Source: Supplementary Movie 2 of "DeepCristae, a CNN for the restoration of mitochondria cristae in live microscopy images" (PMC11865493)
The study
The authors train a neural network, DeepCristae, on 2D STED images of mitochondria and their computationally degraded copies. They then apply it to live images from several microscopes, aiming to recover cristae, the folds of the mitochondrial inner membrane, from low-light, low-resolution data.

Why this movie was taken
It tests the network on lattice light-sheet microscopy (LLSM), a fast, low-light but diffraction-limited 3D method. Cells are live human RPE1 cells with no stated treatment, labelled with PKMITO-Orange ("PKMO", shown in orange), a mitochondrial dye that reveals cristae. The related figure shows maximum projections of 3D stacks (71 planes, 325 nm apart), deskewed and Richardson-Lucy deconvolved ("raw"), then restored by DeepCristae. Its stacks are 1.31 s apart. The film is an edited montage with a wide view and a zoomed region; the exact order of raw and restored views is not stated. Scale bars are drawn; the related figure uses 5 µm (full field) and 1 µm (zoom), but the movie's values are not legible.

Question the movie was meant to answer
What can be seen of mitochondrial shape and internal structure over time, and how do raw and restored images compare?

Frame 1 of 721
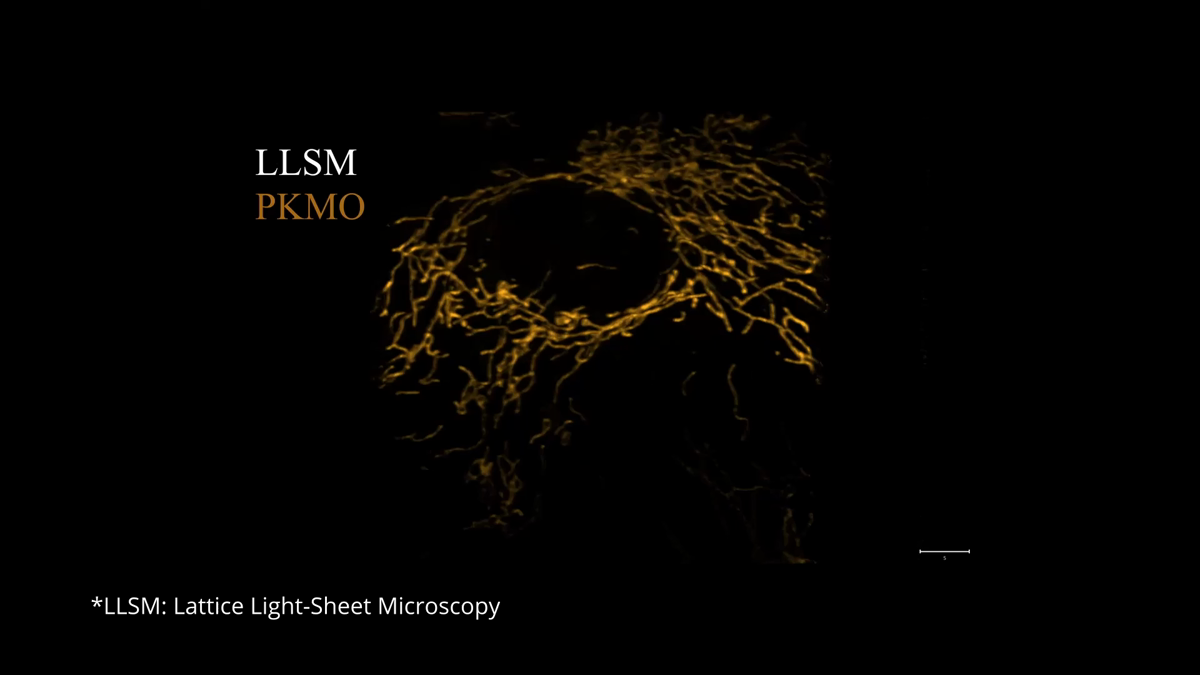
An RPE1 cell keeps its mitochondria as a tubular network around the nucleus, and here that network looks elongated and largely unfragmented. PKMO marks the inner membrane, whose folds, the cristae, house the respiratory chain and ATP synthase. In other work, loading of such cationic dyes depends on membrane potential, so the strong labelling suggests energised mitochondria, though it doesn't measure potential.

The nucleus excludes mitochondria and leaves the large oval void. Long tubules bundle along its margin, and a denser mesh fans out from one side toward the periphery. The short filament crossing the void probably lies above or below the nucleus, since a projection collapses depth; for the same reason, some apparent branches and loops may be tubules merely crossing. The isolated, fainter tubules farther out lie in thin cytoplasm or perhaps in a neighbouring cell.

Normally, motors carry mitochondria along microtubules while fusion by mitofusins and OPA1 balances Drp1-driven fission; one frame cannot show any of this. At this scale the tubules look continuous, with no resolved cristae: their spacing, typically around 100 nm, falls below the diffraction limit. The experiment asks how much of that internal structure, and its changes over seconds, restoration can recover without inventing it.

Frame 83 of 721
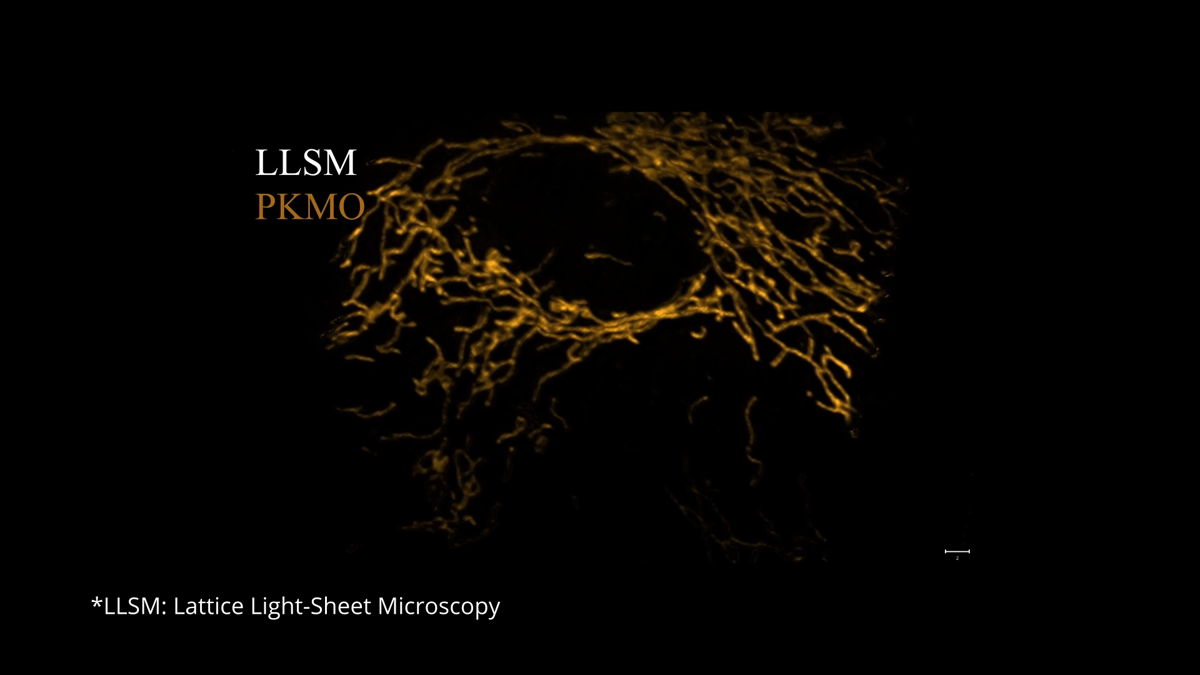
The mitochondria keep every position and shape over this interval. The view turns by about 11 degrees, tips slightly and zooms in, and once that is allowed for the tubules superimpose, so playback appears to hold one moment in the cell's life. The larger tubules are not swollen, and the stillness cannot show tethering or slow dynamics.

The short mitochondrion crossing the nuclear void looks more sloped only because the whole view turns; it does not bend or pivot. The tipping does place it in depth. It slides by roughly 0.3 µm against the perinuclear bundle, the nearby hook and the flank, which keep register with one another. It therefore lies at another level, which fits a tubule running over or under the nucleus.

Fission, fusion and transport cannot be judged from a held moment. What it does show is architecture: long, unbeaded tubules with strong PKMO labelling, and no fragmentation of the kind that often follows acute light damage in other cells. Cristae remain unresolved.

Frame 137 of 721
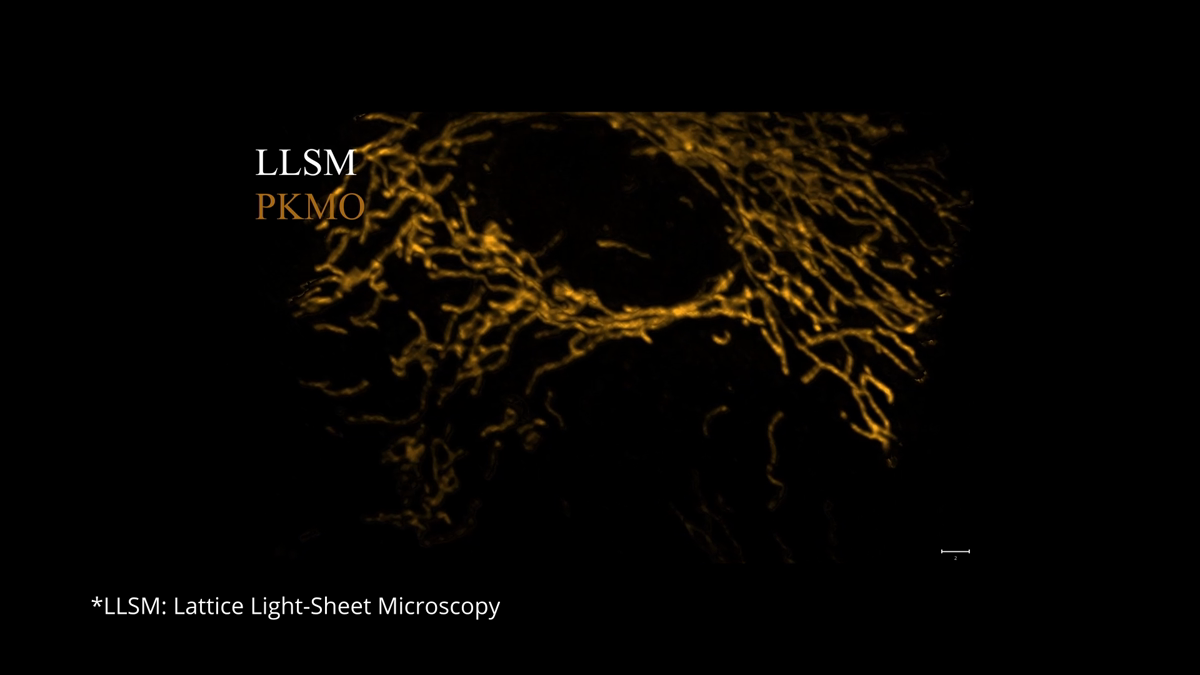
The mitochondria neither flex nor travel here. The view finishes turning and goes on zooming, and every tubule, including the hook outside the perinuclear bundle and the filament crossing the nuclear region, superimposes on its earlier shape. This still looks like one held moment, so neither the quiet of the network nor the persistence of its branches is evidence about dynamics.

The layout itself is informative. On the flank beside the nucleus, long tubules run roughly parallel and fan outward, probably along microtubules, which in other cells guide kinesin and dynein as they carry mitochondria. Closer to the nucleus the tubules pack into a bundle, while short, unattached pieces such as the hook lie apart.

Forked profiles at the flank's outer edge could be true junctions made by fusion of a tip to a tubule's side, or tubules crossing at different depths. Cristae are still unresolved, so outer shape is all that can be read.

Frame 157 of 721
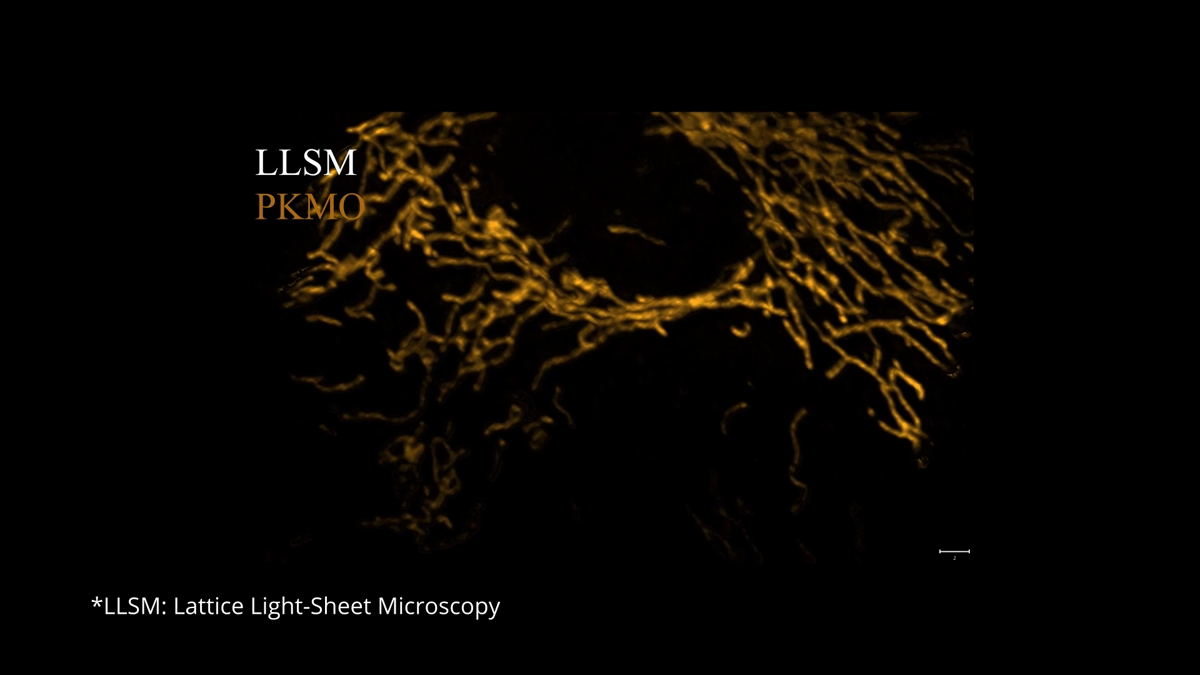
The mitochondria show no change beyond the zoom: hook, bundle, flank and the filament over or under the nucleus superimpose exactly on their earlier outlines. Playback is still holding one time point, so this says nothing about how often the network divides, fuses or moves.

The hook outside the bundle is an open curve in this moment, not a closed ring. In other cells, ring-shaped mitochondria often accompany stress or depolarisation. Its open shape, with unbeaded tubules and strong PKMO labelling elsewhere, gives no hint of damage at the moment sampled, though one short mitochondrion is weak evidence.

The long tubules keep their parallel course toward the periphery, a pattern that microtubule tracks and ER contacts could produce, but this movie labels neither. Cristae are still not resolved.

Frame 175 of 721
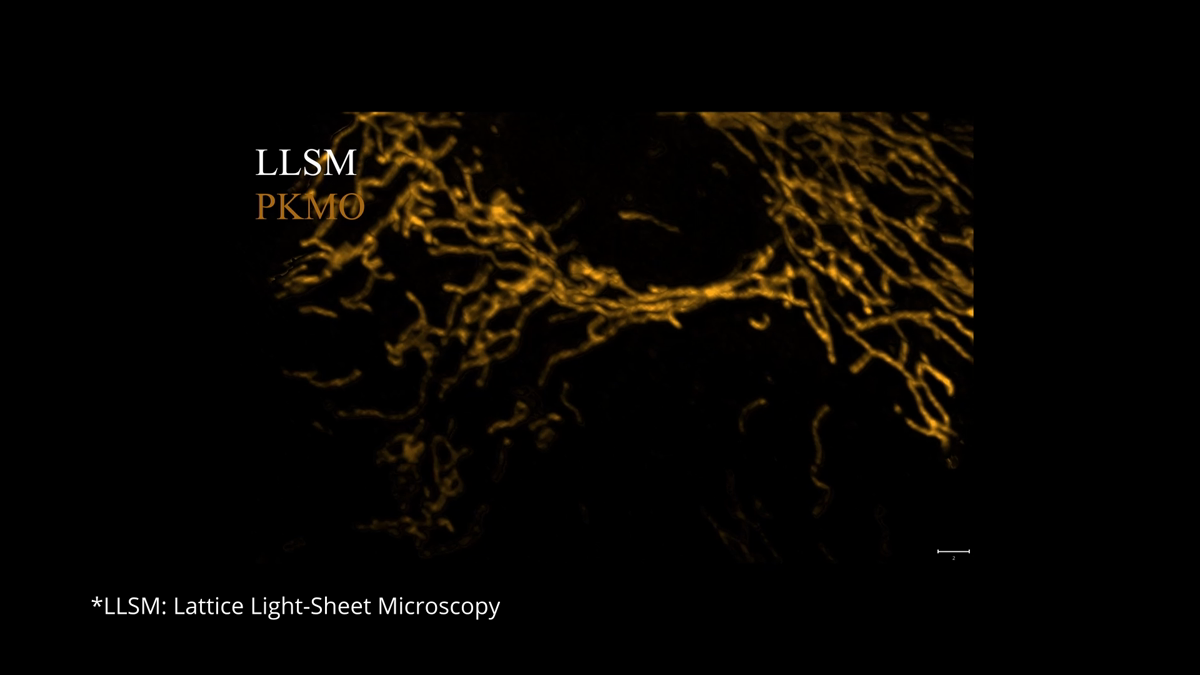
The mitochondria stay as they were, and only the zoom spreads them apart, so the cell is still being shown at one moment. The hook keeps its curl and the filament over or under the nucleus keeps its slope because no biological time passes, not because anything anchors them.

The isolated tubule away from the bundle has a wavy contour. Such bends could come from several attachment points along cytoskeleton or ER, from motors pulling in different directions, or from crowded cytoplasm resisting straightening; only real time could separate these. A small Y-shaped mitochondrion in the flank has three arms, which fits a true branch but doesn't exclude overlap in depth.

PKMO signal varies along some tubules. These patches could reflect overlap, thickness or depth, and cristae remain unresolved.

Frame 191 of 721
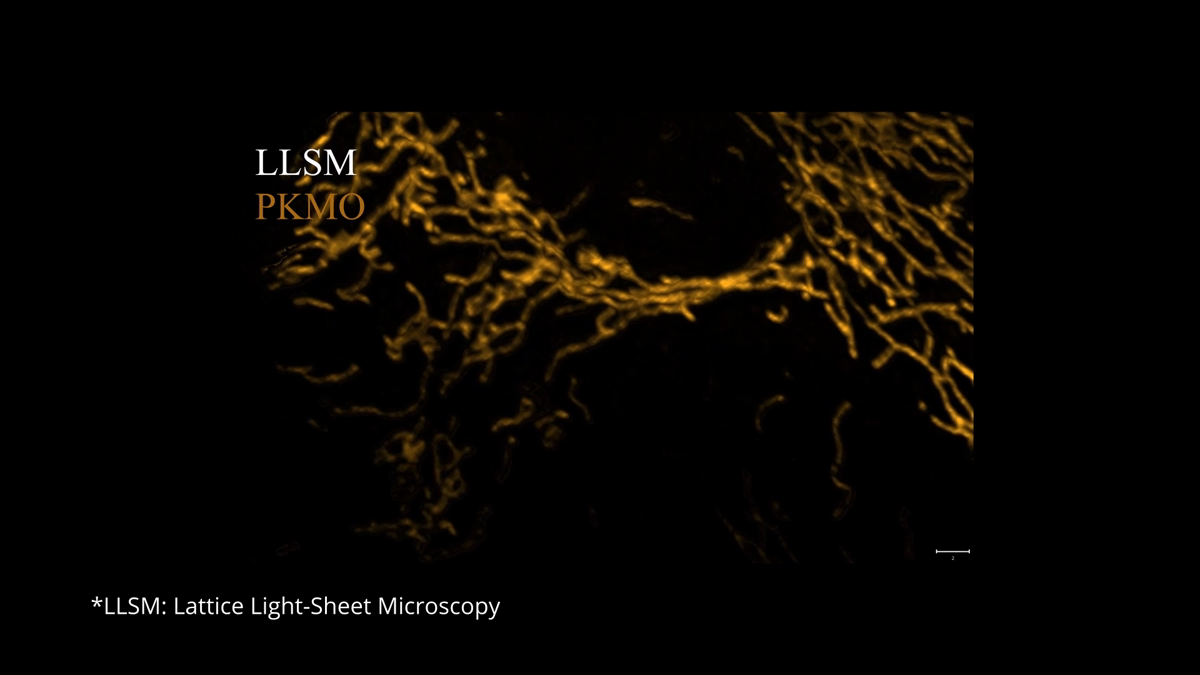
The mitochondria are unchanged, and the forked outer tubules are partly cut off by the zoom rather than retracting. The same moment is still held, so the absence of fission, fusion and transport is not a finding about the cell.

The isolated wavy tubule has uneven PKMO signal near its lower bend. Two narrow dips flank a short bright segment, and the stretch below is dim. A dip could be a thin neck, a part lying at another depth, or a gap between mitochondria placed end to end. In other cells, fission starts at such constrictions, often where ER wraps the tubule and Drp1 assembles, but many narrow places never divide, and nothing here labels either.

Cristae remain unresolved, so inner-membrane organisation at these dips cannot be read.

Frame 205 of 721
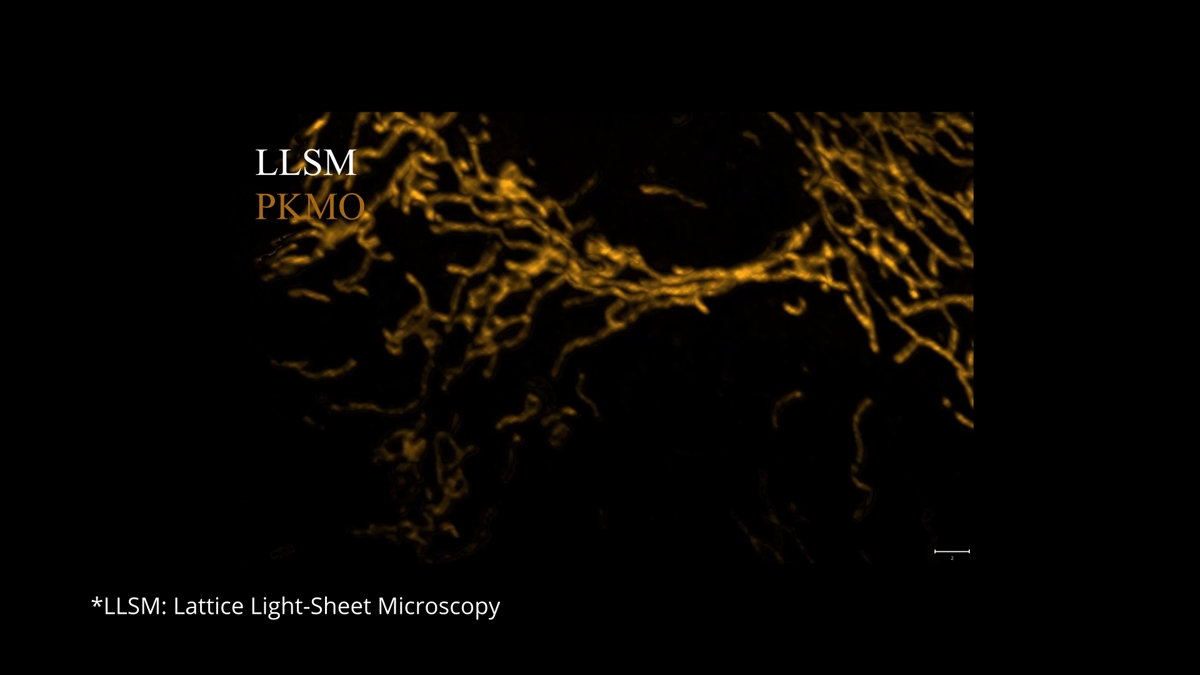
The mitochondria again hold every shape and position while the view zooms, so this remains one moment and the hook, bundle and filament tell us nothing about rates.

Two narrow places matter for what the network could do next, because fission would be expected to start from a constriction. On the isolated wavy tubule, the weak PKMO dips near the lower bend separate pieces that lie in line. A thin neck, a dip in depth or two mitochondria lying end to end all fit. In the flank, a thin, dim tubule runs into the outer fork beside a short blunt arm. Neither can be called stable or active from a held view.

In other cells, ER tubules and Drp1 tighten such sites over tens of seconds, and the same sites can also recruit mitofusins [PMC9725753]. Neither ER nor these proteins are labelled here, and cristae remain unresolved.

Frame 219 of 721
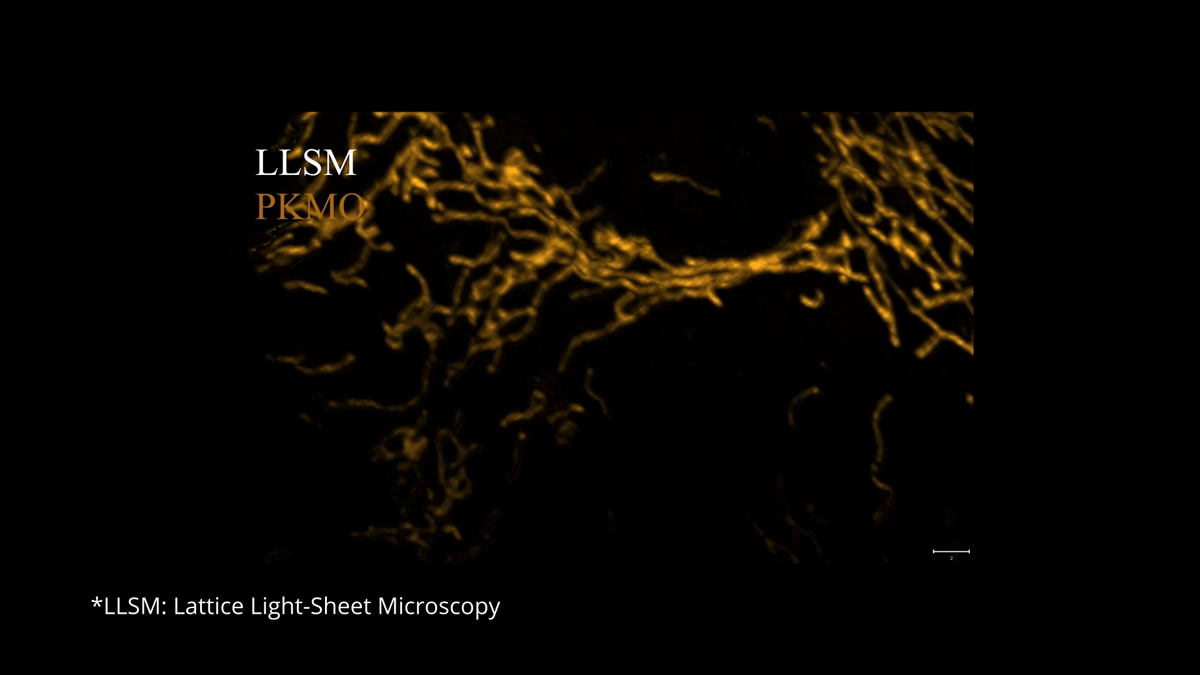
The mitochondria don't change as the zoom continues; the same moment is still on view, so an unchanged narrow site is not evidence against constriction.

The perinuclear bundle shows how closely mitochondria can lie without losing their identity. Its tubules run nearly in contact, yet several strands remain distinguishable. In other cells, proximity alone doesn't cause fusion: mitofusins must first dock the outer membranes, and OPA1 then helps join the inner ones. Neighbours may therefore share a microtubule track without merging, although some strands may be separated in depth.

The bundle hugs the nuclear margin, a place where microtubules are often dense and the cell is thick, so many tubules can pack there. Smooth PKMO labelling along the strands leaves cristae unresolved.

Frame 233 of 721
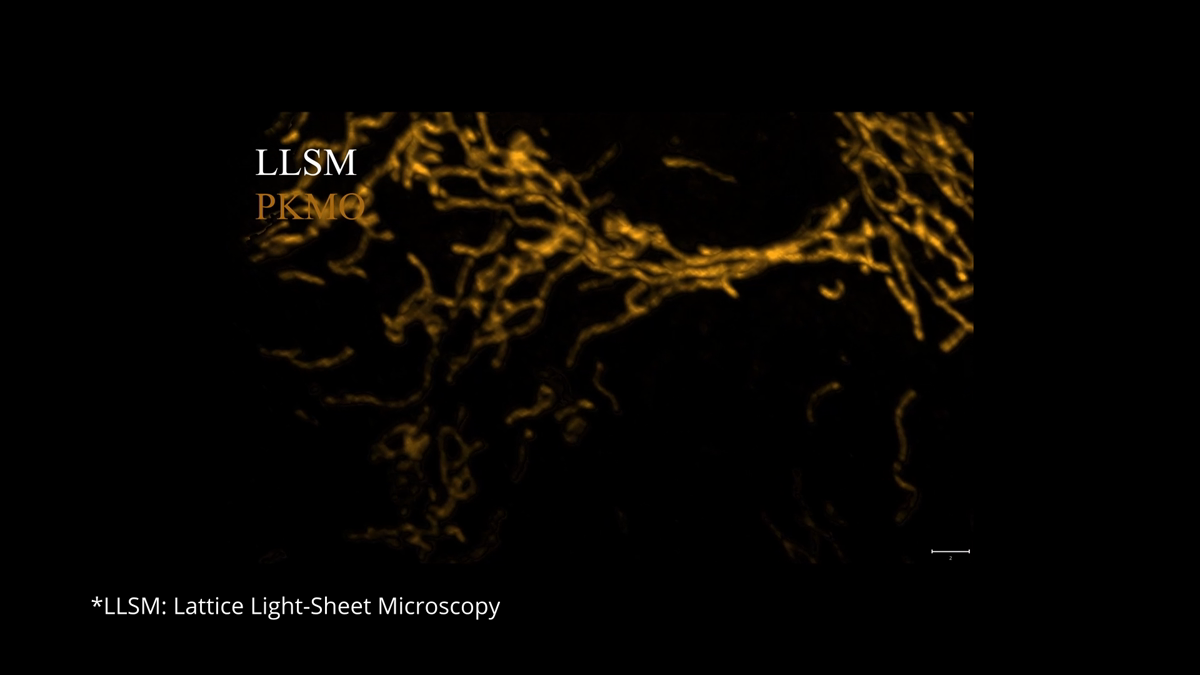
The mitochondria keep the same shapes and positions, with the hook's curl unchanged, because the view still holds one moment and only zooms.

The informative difference is spatial. The bundle and flank label strongly, while tubules far from the nucleus are dim, including a cluster with loop-like profiles. If this is a maximum projection, as in the related figure, stacked tubules don't simply add, so residual blur from close neighbours or stronger labelling could explain the bright bundle. The dim group may belong to a neighbouring cell that took up less dye. Lower membrane potential or fewer cristae could also contribute; PKMO depends only partly on potential and is not recommended for monitoring it [PMC9907107], so these can't be separated here.

The loops in the dim cluster could be true rings or crossing tubules, and an unaltered hook near the bundle says nothing about the state of mitochondria there. Cristae remain unresolved.

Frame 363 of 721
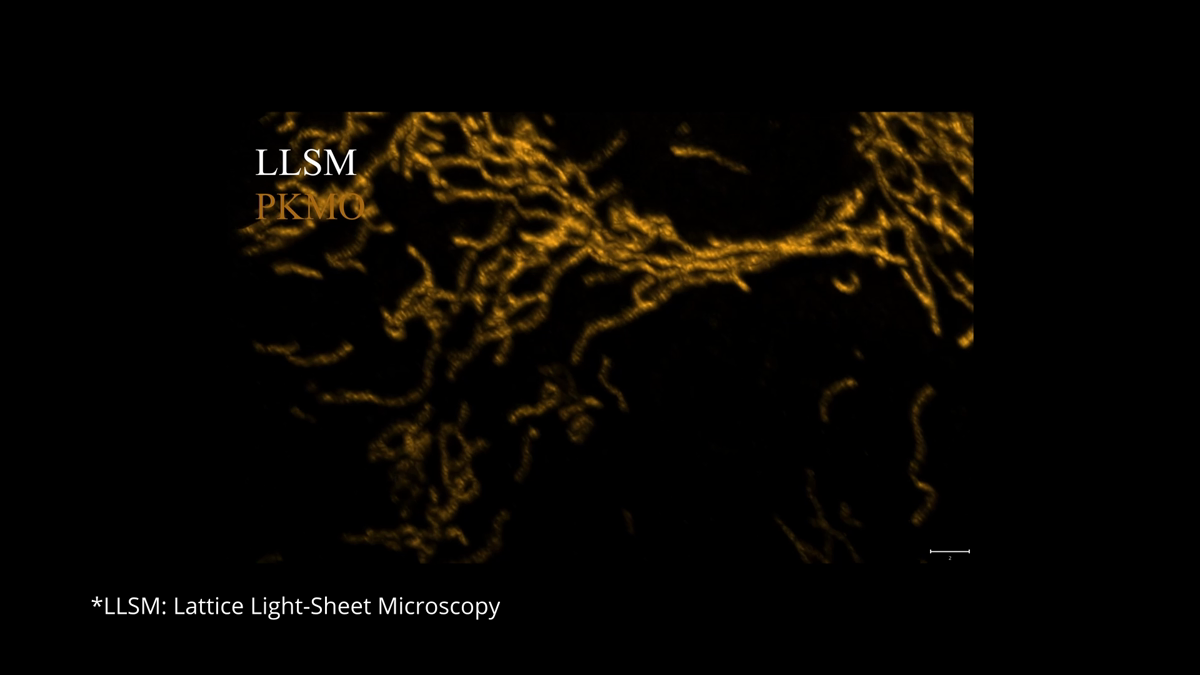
The mitochondria keep their outer arrangement while PKMO signal along them turns from smooth to finely granular. The change appears in a single step in every tubule, bundled or isolated, within an otherwise frozen view, so it almost certainly marks a switch to the DeepCristae-restored view of the same moment and not coordinated inner-membrane remodelling. The alternating bright and dim spots would fit cristae or groups of cristae separated by matrix, where the folds concentrate respiratory chain and ATP synthase. Yet clear transverse folds aren't distinguishable here, and amplified noise or network-generated texture could look similar.

Restoration also redistributes brightness. The dimmest tubules gain about 1.7-fold while the brightest barely change, so distant mitochondria stand out more without any rise in potential or dye uptake. On the isolated wavy tubule, the dim lower stretch fills in, but the two narrow dips near the lower bend stay about as deep as before. The restored view therefore neither bridges those dips nor decides between a thin neck and separate mitochondria. A held moment cannot show fission, fusion or transport.

